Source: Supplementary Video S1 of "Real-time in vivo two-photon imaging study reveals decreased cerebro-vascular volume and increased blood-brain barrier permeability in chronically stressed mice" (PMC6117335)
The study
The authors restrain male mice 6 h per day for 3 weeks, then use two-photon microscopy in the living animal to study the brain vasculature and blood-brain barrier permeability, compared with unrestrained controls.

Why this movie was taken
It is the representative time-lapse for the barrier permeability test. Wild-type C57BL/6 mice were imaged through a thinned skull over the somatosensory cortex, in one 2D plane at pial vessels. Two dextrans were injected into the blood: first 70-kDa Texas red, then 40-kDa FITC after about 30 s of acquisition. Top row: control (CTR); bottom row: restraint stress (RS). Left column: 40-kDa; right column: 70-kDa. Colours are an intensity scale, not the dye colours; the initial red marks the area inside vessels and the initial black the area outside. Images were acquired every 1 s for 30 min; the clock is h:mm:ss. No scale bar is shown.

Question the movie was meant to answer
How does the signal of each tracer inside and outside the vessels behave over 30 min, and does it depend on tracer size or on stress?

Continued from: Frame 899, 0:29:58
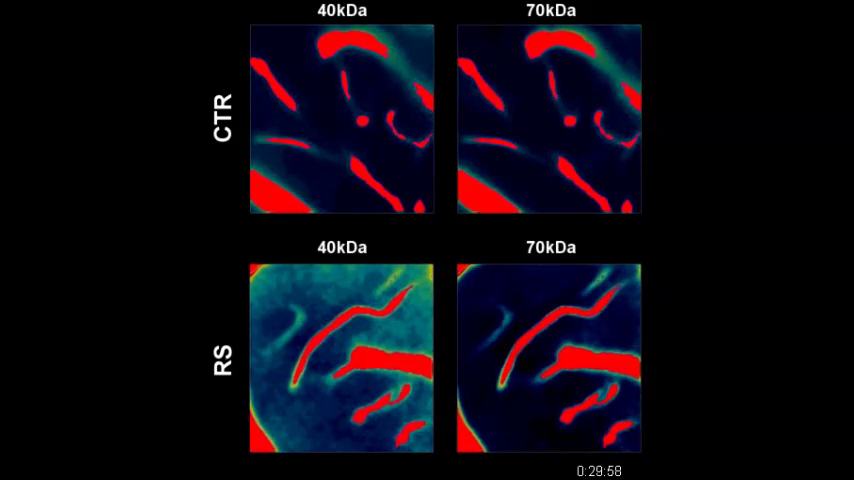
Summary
Brain endothelial cells, sealed by tight junctions and limited in vesicle transport, normally keep dextrans in plasma. At 0:00:00 the 70-kDa dextran already fills the pial vessels in both mice. The 40-kDa dextran reaches the control vessels by 0:00:32 and the stressed ones by 0:00:36, as a blood-borne bolus would. In the stressed mouse, 40-kDa signal then builds outside the vessels: a doubtful haze by 0:02:00, clear by 0:02:48, and broad by 0:06:16. It peaks at about 0:10:00 on the side where it began and two minutes later on the far side, falls modestly to about 0:17:05, and then swings within a narrow range to 0:29:58 with its one-sided gradient intact. The late swings run opposite to the saturated cores of small vessels, so they probably reflect focal depth more than leakage. Entry and removal may roughly balance, and none of this shows resealing. The 70-kDa dextran leaves only a faint trace outside, strongest at the end. The control mouse gains a much weaker 40-kDa signal from about 0:03:44 and little 70 kDa. Loosened junctions could explain the size selection, but vesicles or local injury remain possible.

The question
In these two mice, extravascular signal depends on both tracer size and condition: only the stressed mouse develops a broad, strong 40-kDa haze, the control mouse's 40-kDa gain is slight, and 70-kDa dextran stays almost confined to vessels in both. Inside the masked vessels the display is saturated, so plasma rise or clearance cannot be followed there. The movie therefore answers the question partly: clearly for signal outside vessels, poorly for signal inside. Comparing 0:00:00, 0:02:48 and 0:06:16 shows the divergence; 0:20:01 and 0:29:58 show that it persists. One mouse per condition cannot establish that stress is the cause, and different dyes, injection times and display baselines weaken the size comparison.

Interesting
First, the stressed mouse's haze starts and peaks on one side, and tissue beside the small far-side vessel stays darker to the end. Leakage may be concentrated at particular vessels, perhaps outside the plane. I am fairly sure of the gradient, not of its source; volume imaging with tracer-labelled vessel walls could locate it, and varied window positions could test for skull-thinning injury.

Second, after about 0:14:00 the haze rises when the small upper vessel loses its core and falls when it returns. Tracer is therefore probably unevenly spread in depth, perhaps as a layer of perivascular or subarachnoid fluid, which also makes the late balance of entry and removal uncertain. Depth stacks would test this; a second tracer of the same size, injected at 20 min, with plasma sampling, would test whether the path remains open.

Third, control tissue gains weak 40-kDa signal beside the large corner vessel without matching 70 kDa, and beyond the curved vessel more than 70 kDa. A slight baseline or preparation leak is plausible, with moderate confidence; plasma outside the plane could contribute. If it is a leak, stress would differ in degree rather than in kind. Conversely, the stressed mouse's 70-kDa trace ends higher than at the 40-kDa peak, so some larger dextran may also escape. Unsaturated depth stacks with swapped dyes would help settle both.

